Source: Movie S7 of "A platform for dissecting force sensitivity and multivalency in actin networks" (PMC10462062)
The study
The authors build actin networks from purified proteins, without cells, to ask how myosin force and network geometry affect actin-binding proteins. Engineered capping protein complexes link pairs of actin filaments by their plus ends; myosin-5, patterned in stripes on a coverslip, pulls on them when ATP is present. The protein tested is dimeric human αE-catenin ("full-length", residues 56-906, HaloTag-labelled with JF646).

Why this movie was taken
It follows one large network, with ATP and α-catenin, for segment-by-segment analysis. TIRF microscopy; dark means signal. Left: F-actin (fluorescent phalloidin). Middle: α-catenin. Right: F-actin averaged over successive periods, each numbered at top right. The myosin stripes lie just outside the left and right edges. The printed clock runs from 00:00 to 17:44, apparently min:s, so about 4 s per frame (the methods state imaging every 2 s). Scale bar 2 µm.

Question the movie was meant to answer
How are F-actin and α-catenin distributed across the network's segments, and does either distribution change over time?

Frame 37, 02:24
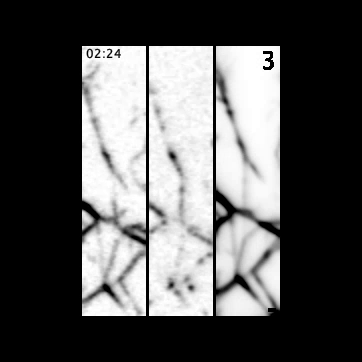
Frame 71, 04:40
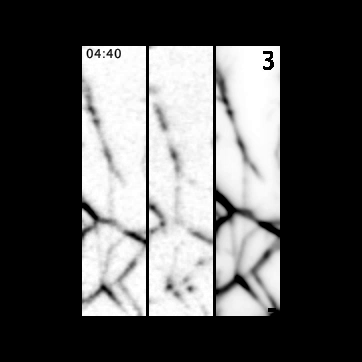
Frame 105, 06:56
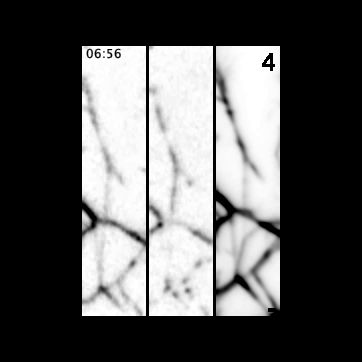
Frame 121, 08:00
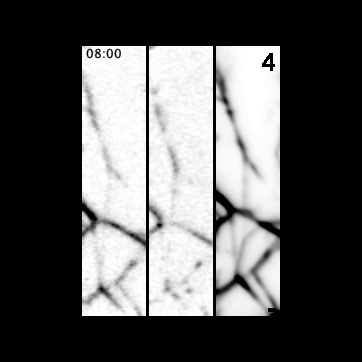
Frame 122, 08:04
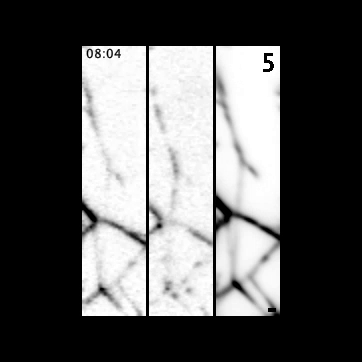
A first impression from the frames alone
A strand splits into an α-catenin-rich, actin-poor branch and an α-catenin-poor, actin-richer branch, and the contrast lasts over 13 minutes. Seen: from 02:24 the upper strand divides. The branch reaching the heavy bundle has very faint F-actin but clear α-catenin, while the free tail has brighter F-actin and is nearly bare except, later, at its tip. Both branches come off the same strand and lie in the same small area, so uneven illumination or a limited α-catenin supply is an unlikely cause. Inference: the bridging branch probably carries more load, so this fits force-favoured binding; polarity, filament spacing or cooperative inheritance of an older pattern would fit too. The side link was already poorly labelled before it broke, which favours a pre-existing difference.

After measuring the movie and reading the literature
Alpha-catenin contrast between actin arms predates break
At one fork in one actin network, one arm holds about six times more alpha-catenin per unit of actin than the other for over 13 minutes, but the contrast was already there before the break and the supposedly free arm is pinned and pulled, so a simple loaded-versus-slack explanation fails while the true cause stays untested.

What cannot be settled comes first. The cause is untested: no cutting, bleaching, polarity label, force probe or ΔC movie is available. My strongest argument against load per filament rests on one strand, and it failed to generalise: in Movie S6 thin stretches were barer in 27 of 61 segments and richer in 34.

The observation is real, at 1 fork. In 5 of 5 states after the break, the arm reaching the heavy bundle has about a third of the tail's F-actin or less, yet more α-catenin: ratios about 2.0 and 0.33. The opposite ordering of the two channels argues against scaling, bleaching or TIRF height.

Two parts of the first reader's account change. The strand did not newly split: the tail is the stump of a side arm that broke between frames 36 and 37, and the contrast was present in both earlier states. At the break the bridge lost about half of both signals, so its higher ratio reflects lost actin, not gained α-catenin. Nor is the tail free: its remnant swivels about a fixed point after collapse, the tip stayed put earlier while the tail lengthened, and the kinked fork requires the tail to pull (bridge:tail tension 0.73-1.55). That the pin existed before collapse is inferred. A loaded bridge beside a slack tail therefore fails; higher load per filament on the thinner bridge, the authors' model, survives.

Against that model in this network: one unbranched strand, nearly equal in total tension, is barest where thinnest in 16 of 16 windows over 16 minutes, and the pattern moves with the strand's actin features. One α-catenin spot persists on an unloaded remnant. For that model: the S6 segments lean its way, and α-catenin on the recoiled strand faded within seconds, though focus is confounded.

In S6, 38 of 55 segments keep their internal ratio pattern over 80 s, but only 11 of 29 from soon after ATP. Reversed arms occur at 4 of 15 forks, mostly with unreliable low signals.

My reading, at 45%, is that local filament identity dominates here, with load as co-factor; load alone gets 38%. The paper highlights this bridge's rising ratio and explains it by load per filament (Figs 3, 5). What is left as new is the pre-break contrast, the loss of actin behind the rise, the pinned tail and the lasting pattern in one strand. Deciding tests: cut the bridge, bleach a patch, label polarity, repeat with ΔC, whose still image is also beaded.

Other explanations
1. Higher load per filament on the thin bridge (authors' model), about 38%. For: the fork angles give bridge:tail total tension 0.73-1.55, and the bridge has about 3-4 times less actin, so its load per actin would be roughly 2-6 times higher; S6 leans this way within segments (34 of 61, median r -0.25); ATP shifts FL but not ΔC populations (Fig. 4). Against: 1 strand in series, second side arm with bridge-like actin and no label, α-catenin on 1 unloaded tip. The first reader's simpler version, loaded bridge and slack tail, is excluded by the kink and the pinned point, if the pin seen after collapse was there before (inferred).

2. Polarity-dependent binding, not separable from the best explanation. Homodimers form directionally asymmetric catch bonds (PMC8894357). No polarity label.

3. TIRF height or pinning, about 7%: should move both channels the same way; the order is reversed, and the dimmer proximal tail (actin 17-25, α-catenin 6-10) is still below the bridge.

4. Unlabelled or bleached bridge actin inflating its ratio, about 7%: the simultaneous drop of both channels at frame 37 argues for real filament loss; not excluded.

5. Registration or display scaling, about 3%.

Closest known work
Nearest: PMC10462062 (source, opened). Same: this network, heterogeneous and rising ratio on the bridge. Left as new: the contrast predates the break, the rise comes with loss of both signals, the tail is pinned and tensed, and one strand keeps a fixed several-fold pattern for 16 min.
PMC7588232 (opened, passages): force on F-actin enhances α-catenin ABD binding; cooperative binding cited; warns raw actin intensity is not a proxy for filament number. No forks.
PMC8894357 (opened, passages): homodimer asymmetric catch bond, lifetimes up to about 145 ms. No networks.
PMC13233326 (opened, passages): myosin-made actin supercoils bound by α-catenin; can persist after breakage. No minute-long patches shown.
PMC11827635 (abstract only): cooperative clustering with afadin and vinculin, absent here.
PMC5404920 (abstract only): cooperative loading of tropomyosin cables.

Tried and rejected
- Thin-is-bare as a general rule against the load model: failed in S6 (27 of 61 segments).
- S6 persistence from early times: weaker, 11 of 29 segments with within-segment r > 0.5 and segment r 0.50 for frames 20-45 against the end, so the pattern is built up or rearranged after ATP, not fixed from the start.
- Collapse as a release test: recoiled upper strand shows an α-catenin patch in frames 243-245 (ratio 0.61-0.48) and then fades to noisy lower values while some actin remains. This favours force dependence, against my reading, but the strand also leaves the TIRF field.
- Lower strand as same-tension continuation of the bridge: it survives the bridge, so equal tension is not secured.
- First S6 fork search found none because masking was too wide.
- Frame-by-frame tip tracking after collapse is unreliable.

